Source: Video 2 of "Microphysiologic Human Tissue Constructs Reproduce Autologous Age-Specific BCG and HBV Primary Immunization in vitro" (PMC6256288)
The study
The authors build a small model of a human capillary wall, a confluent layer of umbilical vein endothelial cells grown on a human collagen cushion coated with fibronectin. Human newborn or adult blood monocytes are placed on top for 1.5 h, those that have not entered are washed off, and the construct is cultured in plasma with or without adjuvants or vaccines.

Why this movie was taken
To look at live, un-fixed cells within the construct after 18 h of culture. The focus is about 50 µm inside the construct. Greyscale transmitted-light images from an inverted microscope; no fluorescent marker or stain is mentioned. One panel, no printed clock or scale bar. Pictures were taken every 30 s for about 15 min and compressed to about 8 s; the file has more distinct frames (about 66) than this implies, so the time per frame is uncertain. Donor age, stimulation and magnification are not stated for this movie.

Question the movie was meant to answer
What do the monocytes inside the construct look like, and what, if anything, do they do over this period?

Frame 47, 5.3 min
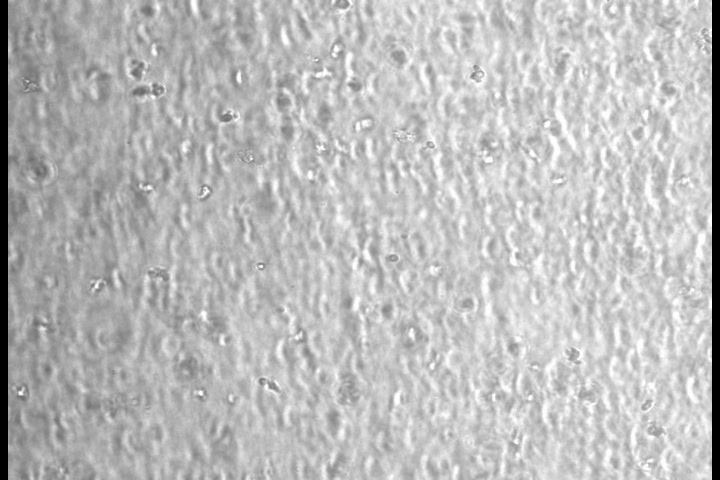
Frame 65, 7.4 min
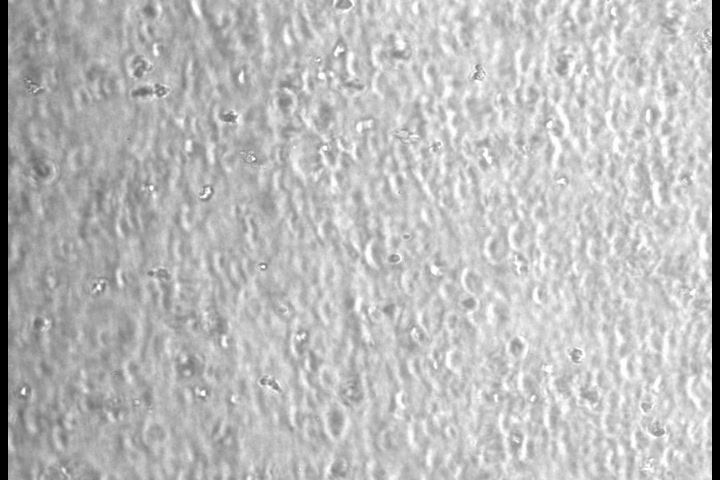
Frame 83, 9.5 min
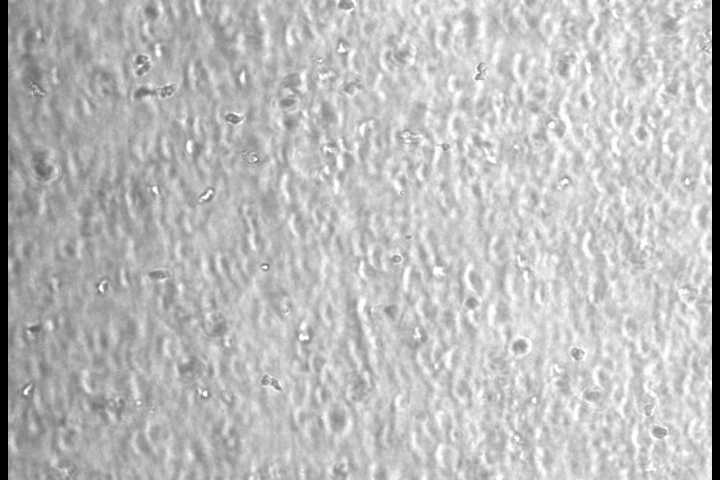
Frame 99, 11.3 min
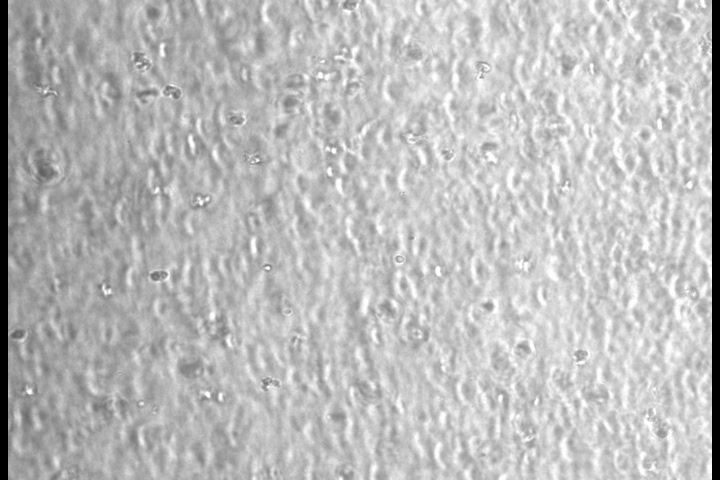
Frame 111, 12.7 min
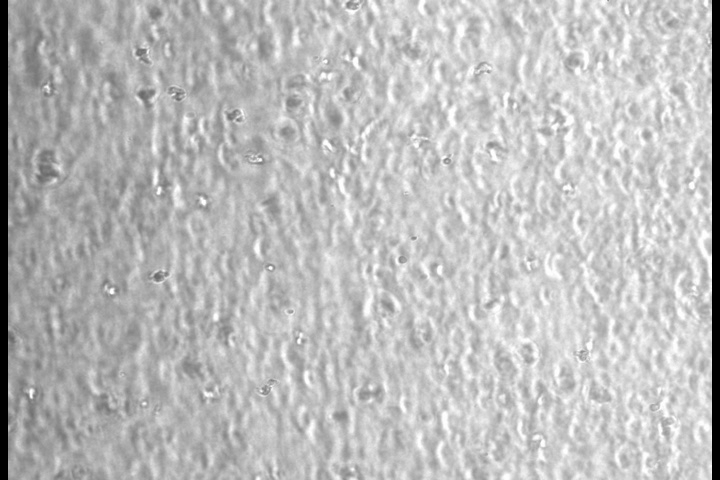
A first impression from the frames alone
A small motile body approaches a stationary granular cell, creeps around its edge, leaves, then turns back and settles nearby. Seen: the body stretches to a streak and advances (5.3-7.4 min), reaches the granular cell's lower edge by about 11.3 min, passes along its lower and right sides to the top by 12.7 min, then parts from it, turns back and rests above it, alternating between one and two spots. The granular cell stays put and rounds up. Inference: surface-guided scanning of one leukocyte by another, shared collagen guidance, or a motile cell fragment. A process pinched off the granular cell is less likely, because the body approached from a distance. The background does not predict cell-cell contact behaviour inside the matrix. Limits: it crosses a bright background patch at about 6 min, and the recording gap falls near first contact.

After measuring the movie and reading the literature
Small body skirts a larger cell, then leaves
In a collagen model of a vessel wall, one small moving body appears to reach a larger, nearly still blood cell, pass round its edge and part from it, seen once, with a break in the recording just before the two meet.

The main limit comes first: the recording is interrupted just before the two bodies meet, and there is no stain, depth information or cell-free control. Contact, recognition and the body's identity cannot be tested here.

What is seen is one event. Eighteen hours after human monocytes entered a collagen construct, a small bright body lingers 40-50 px from a dark granular cell, stretches into a streak at f49-57 and comes within 20 px of its centre by f97. Before the gap, 1 of 68 other bright bodies followed moved 15 px or more, against about 25 px for this one; the same automatic follower recovered 20 px of that before losing it.

Between f97 and f99 the picture changes as much as over eight or nine normal intervals. Then the old position is empty and a bright crescent lies under the granular cell. Over seven images it passes round the lower and right sides to the upper right, 8-13 px from the centre, parts to about 20 px, drifts left and stops above the cell. A straight course would have passed 1 px from the centre. The bend suggests two bodies at one depth, but does not prove it. Against this, the rim at contact is no brighter than rims at 12 other dark cells, so the crescent alone could be halo. The granular cell stays nearly still; it rounds before contact and lengthens again afterwards, so rounding is not a response to contact.

The best explanation is a motile small leukocyte, or its visible part, skirting a nearly still monocyte-lineage cell. Obstacle avoidance or a shared collagen track is enough. The same track placed at random passed near one of 13 hand-listed cells in 9% of trials and stayed as long in 4.6%; automatic detections gave more. The event was chosen for its look, so these figures do not show attraction.

Video 3, the only other live movie, repeats the approach and apparent edge contact once: a small body reaches a larger dendritic cell, is unresolved for about two images, and a refractile globule then sits on the upper edge. It never leaves, and a bleb is not excluded. The full sequence repeats in 0 of 1.

The passages and Figures 1, 2 and 4 of the source paper, and its movie legends, do not report it. Monocyte migration in collagen is known, as is leukocyte scanning of encountered cells. What is left is a single new example of a known kind of behaviour.

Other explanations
1. Steric detour or shared collagen track: an explanation of the path within the best explanation, about 45%. For: needs only obstacle avoidance. Against: a sideways turn after leaving, over about 10 images of one event.
2. Active surface scanning or adhesion: also within it, about 15%. For: 7 images at the edge; the 1.6% rotation figure; longer association in Video 3. Against: chosen after the fact, one event in each movie, no cell-free control.
3. Motile cell fragment: about 15%. For: the bright part is under half the cell's width. Against: no nuclear stain; it may be only part of a larger cell.
4. Two objects: the first body is lost at the gap and a bleb or process of the granular cell follows: about 15%. For: the interruption; the crescent resembles an ordinary rim. Against: the old position is empty at f99, the 13 px step fits the gap length, and the later object ends about 20 px away as a separate spot.
5. Different depths or optical halo: about 10%. For: transmitted light; rims elsewhere change at the gap. Against: it moves steadily round and then away.
6. Drift or compression: under 2%.

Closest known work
Nearest, PMC4848558 (opened in passages): human monocytes migrate in loose and dense collagen at about 4 um/min with changing shapes. Same: live human monocytes in collagen. Differs: an fMLP gradient, and no small body skirting another cell in the passages read. Left as new: one example of edge passage and departure in a monocyte-colonised construct.
PMC2276041 (opened in passages): review; leukocytes including monocytes move amoeboidly in 3-D matrix, follow fibres, and polarised T cells scan encountered cells. Same: general behaviour. Differs: T cells.
PMC4552846 (abstract opening only): anucleate leukocyte fragments bleb; background to the fragment rival.
PMC6440485 (abstract opening only): short-lived T cell-dendritic cell contacts in lymphatics; different cells and setting.

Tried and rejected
- Chance test with 300 automatic detections, mostly background: discarded. Repeated with 30-57 detections and 13 hand-listed cells.
- Population controls of checks: used only as leads. A check had 3 bodies per half, and a check's cut-off loses the target itself. Replaced by a check, which works before the gap and fails its positive control after it.
- Video 3 automatic tracking locked onto the large cell's rim at f33, f39 and f57, so its approach rests on the images and the other positions.
- Far-right pair: no circling. Far-left dark cell with a bright spot: the dark cell moves away and the spot stays, so no repeat.
- Speed in um/min: not given, scale and frame time unknown.

